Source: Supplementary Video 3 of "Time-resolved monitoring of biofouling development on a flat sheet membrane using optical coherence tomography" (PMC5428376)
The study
The authors use optical coherence tomography (OCT) to image, in place and without staining, the material on a flat sheet polysulfone ultrafiltration membrane submerged in a gravity-driven bioreactor, and relate its structure to filtration performance.

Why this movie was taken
It is the long-term run (Experiment 2). The tank was seeded with activated sludge, a mixed microbial community, and fed synthetic secondary wastewater effluent (COD 15 mg/L, higher than in Experiment 1; refreshed every 7 d) at a constant pressure of 4.5 kPa. Each frame is a cross-section at one fixed position, with feed water and any deposit above the membrane. Signal is backscattered light, not a specific marker; the colour scale is not explained. Scans were daily, days 1 to 42, played at 2 frames per second. The file has 51 frames, so the exact day of each frame is unsure. The monitored field was 4.00 mm wide by 1.35 mm deep; the frames may be cropped. No clock or scale bar is visible in the two frames checked.

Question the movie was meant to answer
How, if at all, do the amount and structure of material on the membrane change during long-term filtration?

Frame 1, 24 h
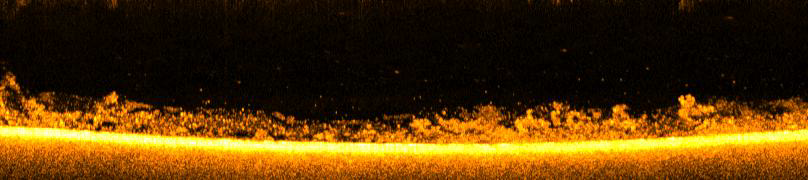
Activated-sludge microbes are being carried onto an ultrafiltration membrane and held there, because water passes through the pores while cells and flocs cannot. The bright, gently curved band is the polysulfone surface, and the rough layer on it is the young fouling deposit. In sludge generally, bacteria live in flocs bound by extracellular polymers (EPS), alongside protozoa and small animals that graze them. Permeate flow brings cells and dissolved nutrients to the membrane; growth and EPS secretion add material, while compression, decay, detachment and grazing reshape or remove it. The run asks how that balance sets the deposit's amount and structure over weeks at constant pressure, and so how easily water gets through.

At about day one, the community already covers nearly the whole membrane, but unevenly: clumps stand up like small cauliflowers, with thinner stretches between them. Dark gaps inside the layer suggest an open, porous structure, although hydrated EPS scatters weakly and could fill some of them. So much material this early probably reflects flocs delivered from the seed sludge more than growth in place. Scattered specks in the water above are probably suspended cells or small flocs. Backscatter cannot separate living cells from debris.

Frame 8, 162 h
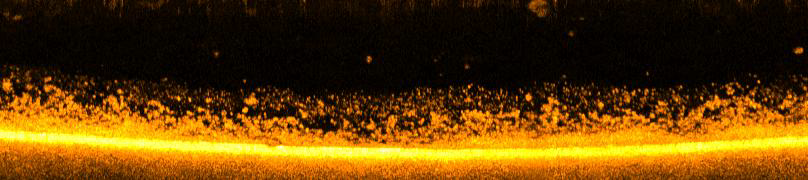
The deposit has nearly doubled in height here, but it was remodelled in steps rather than simply piling up. At 44 h the cauliflower-like flocs still stood out, and a thin film already bridged gaps near mid-membrane. By 63 h that film had broken into specks and the flocs were merging into a dense, more even base against the membrane, probably pressed down by permeate flow and glued by EPS. A sparse, speckled zone lay above it and by about day four had gained a continuous cover, which then thickened. Cells at that surface meet incoming oxygen, nutrients and particles first, so growth and capture could both build it. A cover lying over such sparse material suggests that weakly scattering EPS gel fills many of the dark spaces, rather than open water alone.

Between the last two scans, the cover broke up and the base thinned and opened, leaving loose granules at nearly the same height. That looks like loosening in place more than wholesale sloughing. Grazing, EPS breakdown or disturbance from a feed change could explain it; the images cannot choose between them.

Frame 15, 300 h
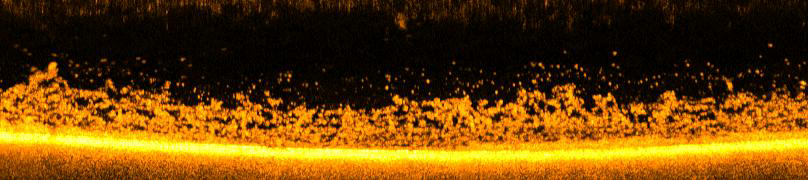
The community has rebuilt itself from loose granules into a connected, porous mat. Its outermost reach is only slightly higher than before, but the continuous mat beneath has gained about a third in height and more of it scatters strongly, so solid biomass has probably increased. First the speckled upper zone thinned, and by about 221 h the granules had merged into a lower, more even layer. Permeate drag and EPS bridging could both close the gaps this way. The mat then built up in two main steps, at 240–260 h and 280–300 h, as branching ridges roofed over dark cavities.

Captured flocs probably supplied part of this gain: large flocs were common in the water at 181–201 h, and one clump reached the mat near one edge, where a mound later stood. Growth on the fed effluent could supply the rest.

Specks hover above the mat at each scan from 260 to 300 h, but not at the same spots. They could be drifting cells and small flocs, or cells swaying on flexible stalks; nothing shows that they are fixed in place.

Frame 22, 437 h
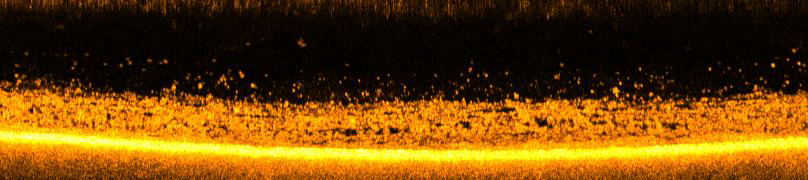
The community has levelled and closed up into a dense, even mat. From 300 to 339 h the mound near one edge sank and the ridges softened while cavities remained beneath them; by 378 h the mound was gone and most nearby cavities had filled with strongly scattering material. Crests fell while some hollows rose, so the mat gained little overall height. Permeate drag probably pressed weak arches down, while growth, EPS and captured particles filled spaces; grazing or erosion could also have trimmed crests.

After 378 h change slowed. Flattened mid-mat cavities, the largest near mid-membrane first distinct at 378 h, hold their places through 437 h, suggesting a cohesive matrix. Fewer open spaces could raise resistance to water flow, but the images do not measure it. A fine, granular fringe has gathered on the surface, probably new attachment or growth. Specks above it take up new positions at every scan even while the mat beneath keeps its arrangement, so they are not rigidly fixed to it; drifting flocs, swimming cells and cells on flexible stalks all remain possible.

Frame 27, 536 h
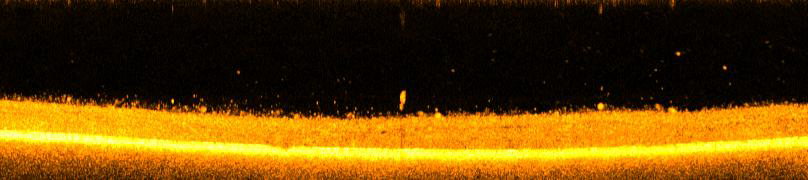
The community is collapsing into a thinner, nearly solid mat, losing about a quarter of its height across this section. From 437 to 477 h the mid-mat cavities flattened, and the material beneath them thinned by roughly a third, while the material above kept about the same thickness. That points to compaction from below more than trimming from above, so the matrix is less rigid than the cavities' earlier persistence suggested. Permeate drag probably squeezed water out of weakened EPS; as pores close, more of the constant driving pressure can fall across the mat and press it further. Cell decay or grazing could also have removed material.

Between 477 and 496 h the surface fringe and most specks above it disappeared; they may have settled, been eaten, or left with a feed change. The surface then sank more slowly, but two small slits inside the mat kept moving toward the membrane, so the lower community was still shrinking. The elongated body above the mat at 536 h could be a floc or a small grazing animal; a single cross-section cannot tell. This denser mat could resist flow more, despite being thinner.

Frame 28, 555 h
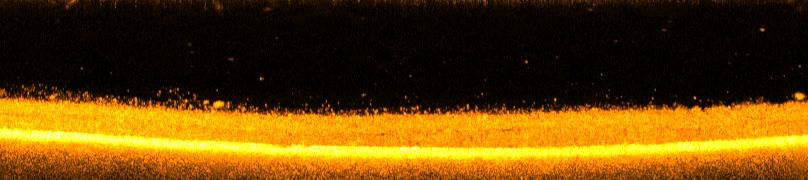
The mat's net collapse has paused, with its thickness nearly the same as at 536 h, but the lower community is still shrinking beneath new material. Two small slits inside the mat stay at the same places along the membrane and both sit closer to it: the material beneath them has thinned by about a fifth since 536 h, continuing the sinking seen over the previous two scans, while the layer above them has thickened. Permeate drag squeezing out water, EPS breakdown or cell decay could all shrink the base, and capture, growth or EPS secretion could build the top. The mat is therefore not at rest; losses below and gains above roughly cancel. Two slits cannot speak for the whole mat, but they agree.

At the surface, granules now form a somewhat fuller fringe, probably new flocs or microcolonies caught by the flow or growing where nutrients arrive. Several larger granules from 536 h are no longer in the same places, so this outer population turns over faster than the mat beneath. The elongated body has left the section, so it was probably not firmly attached; a drifting floc and a grazer both remain possible.

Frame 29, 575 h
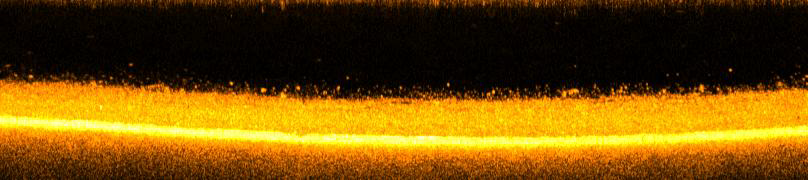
The community has begun to thicken again, adding about a tenth to the mat's height, so gains now slightly outweigh compression. The whole membrane also shifted, so I judge this by the mat's height above it. The top of the mat scatters more weakly than the material below, and small dark gaps lie just under thin, bright surface patches. That suggests fresh, loosely packed material roofing over water or weakly scattering EPS, as on a smaller scale earlier. Swelling of the older matrix could also contribute, so one modest step is not proof of growth.

Specks now crowd just above the mat, while the open water holds fewer. Permeate flow may be drawing suspended flocs down, supplying the new layer; bacterial growth or grazers gathering at the surface could give the same picture. The larger granules at the surface have changed again, supporting rapid turnover there. The two small slits deeper in the mat are no longer visible, so the lower community may still be closing up, or the section may have missed them.

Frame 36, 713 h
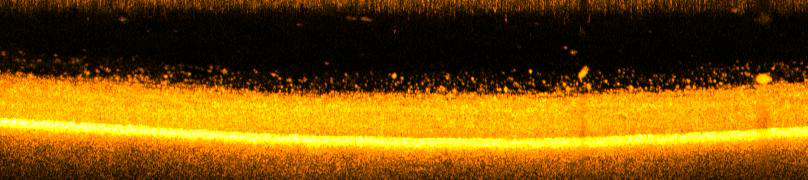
The community keeps thickening, adding roughly a fifth to the mat's height, so the modest gain at 575 h was the start of sustained accumulation. Most of this came by about 673 h; afterwards the height nearly levelled. Small flat gaps just under surface patches at 595–654 h are mostly gone by 713 h, which suggests that loose new material roofs over spaces that then fill or are pressed shut. One of these gaps moved closer to the membrane between 634 and 673 h, while the surface above it rose a little. There, at least, material was added on top of a mat still being compressed, which argues against swelling below as the source; capture, growth and EPS secretion could all contribute.

A deeper fringe of separate specks formed by 595 h and has stayed above the surface as the mat rose. Because permeate flow should draw free particles down, many may be held in weakly scattering EPS, borne on stalks or swimming.

Two large bodies at or just above the surface were not there at 693 h, so they probably arrived as dense flocs or grazing animals. The dim columns beneath them are optical shadows, not gaps in the mat.

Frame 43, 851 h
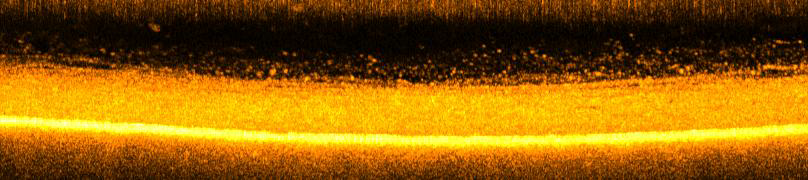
The community is building upward in thin sheets, adding roughly a fifth to the mat's height since 713 h. On one flank, by 732 h, granules had linked into a film standing just clear of the mat over a dark gap; by 752 h that film had joined the surface, leaving only a slit beneath. The slit then sank slightly as material thickened above it, so the gain came from above. Similar flat layers and slits formed later, and some are present at 851 h. The newest layers scatter more weakly than the mat below, so they are probably looser and richer in EPS or water.

This makes the speck fringe, now deeper, a likely source of new mat. The 831 and 851 h scans share so much fine grain that they were probably taken close together. Between them most fringe specks kept their places, while flocs in the water above moved or left. Over that short time the fringe was held in place rather than drifting or swimming, probably by weakly scattering EPS, and permeate drag may draw its sheets down; growth within the fringe could contribute.

The two large bodies were gone by 732 h, and others at 772 and 792 h were gone by the next scan, so such flocs or animals were not lasting parts of the mat.

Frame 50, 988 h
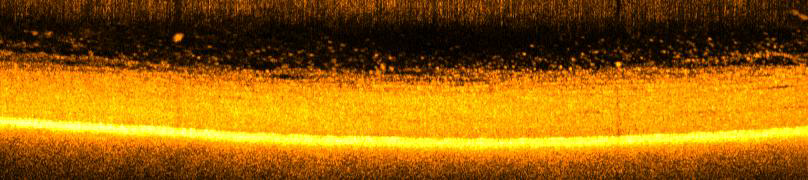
The community is adding new mat from above, but in a rise, a dip and a second rise that together gain about 15% in height. By 870 h granules had linked into a film over a narrow gap near mid-membrane; by 890 h a thick, weakly scattering layer buried that gap. The slit stayed at about the same height above the membrane, so this gain was capture, growth or EPS added on top. By 929 h the mat had lost about half of that gain. Several buried slits had moved about a tenth closer to the membrane, while the layer over the mid-membrane one kept its thickness, so permeate drag probably compacted the mat beneath more than the fresh layer. By 969 h new loose material and films over gaps had more than restored the height.

Three pairs of scans here (890–910, 929–949 and 969–988 h) share so much fine grain that each pair was probably taken close together. Most fringe specks hold their places within each pair, so they are probably bound in weak gel. Dense bodies do not all hold still: two appear between 929 and 949 h, and of four at 969 h two are gone at 988 h, one has shifted and turned, and one stays. Flocs drifting past such a still fringe are possible, but swimming or crawling grazers fit somewhat better.

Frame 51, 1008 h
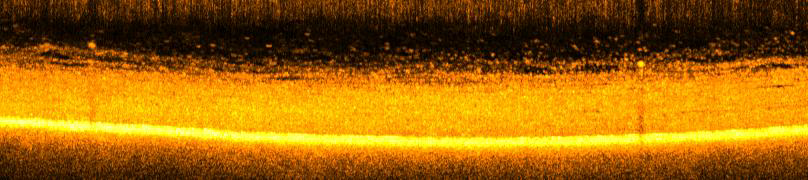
The community is still laying down sheets at its surface while the mat as a whole gains only a few percent in height. Near mid-membrane, the gap that stood under a film at 988 h has narrowed to a slit slightly closer to the membrane, and a granular, weakly scattering layer now lies over it. On one flank a film has come down with the gap beneath it, as permeate drag would do. On the other flank, granules that hung above the mat at 988 h have become a thicker film over dark gaps, so the upper edge there is looser; growth, EPS or settling granules could have built it. A deeper flat slit near one edge persists at almost the same height, which suggests that the older matrix is cohesive there.

The dense bodies of 988 h are no longer in the same places, and similar ones sit elsewhere, casting shadows through the mat. Drifting flocs and mobile grazers both fit.

At the end of the run, the community remains a thick, layered mat whose surface turns over faster than its base, the product of repeated building and compaction rather than steady piling up.

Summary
Permeate flow carries sludge microbes and food to a membrane they cannot cross. Capture, growth and EPS secretion probably build the deposit, while drag, decay, detachment and grazing can compact or remove it. At 24 h the community was a patchy layer of cauliflower-like flocs. It merged into a denser base under a sparse upper zone, loosened into granules around 162 h, and had reconnected as a porous, ridged mat by 300 h. By 437 h the mat was level but still held cavities. Between 437 and 536 h it lost about a quarter of its height and nearly all visible cavities, mostly by compaction from below. Its height then held to 555 h only because new material on top offset continued shrinking beneath. From 575 h it thickened again, with dips. Granules above the surface linked into films over narrow gaps, which were later buried, narrowed or closed. By 1008 h the mat was nearly twice as thick as at 555 h, with a layered, active surface over a more stable interior.

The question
The movie answers this partly. The amount of deposit changes clearly but not steadily: at 24 h it is thin and patchy, by 437 h thicker, at 555 h compressed, and by 851 and 1008 h thicker than at any earlier time. Structure moves from separate flocs (24 h) to a cavity-bearing mat (437 h), a nearly solid one (555 h), then a thick mat with a looser, sheeted top (851, 1008 h). Thickness alone is therefore a poor measure of biomass. Brightness is a weak guide to density because background noise also rises late. One section cannot represent the whole membrane. Exact days are uncertain, and four late pairs (831–851, 890–910, 929–949 and 969–988 h) are probably repeat scans taken close together, so stillness within a pair does not show stability over a day. Neither causes nor resistance to flow were measured.

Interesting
First, a fringe of specks persists above the mat from 595 h despite permeate drag, and films form within it. In the four close pairs about three-quarters or more of the specks kept their places, yet the pattern was new at later scans. Cells may be held in weakly scattering EPS and become the next layer. I am fairly confident that the late fringe is held still over short times but less so in the EPS. Lectin staining, and tracking fluorescent beads or labelled cells between frequent scans, would test it.

Second, the mat collapsed from below. At 437–477 h material above the cavities kept its thickness while that beneath thinned, and from 496 to 555 h the material beneath two tracked slits thinned by over 40% as the surface gained. Buried slits also sank at 910–929 h, so building on top and shrinking below may run together. Cells at the base may have starved or lost oxygen, weakening the EPS there. I am fairly confident that the lower mat shrank, but the cause is a guess. Oxygen microsensors, live/dead staining by depth, and pressure-release tests would separate decay from reversible squeezing.

Third, large bodies appear, shift and vanish between scans, even between close scans in which the surrounding specks stay still. They could be grazers or dense flocs; I lean slightly toward grazers, with low confidence. In other gravity-driven systems, near absence of small animals went with smooth, even biofilms [PMC4219780], so grazers could matter for structure here. Scans seconds apart, light microscopy, and runs with grazers filtered out would identify them and show whether they reshape the mat.

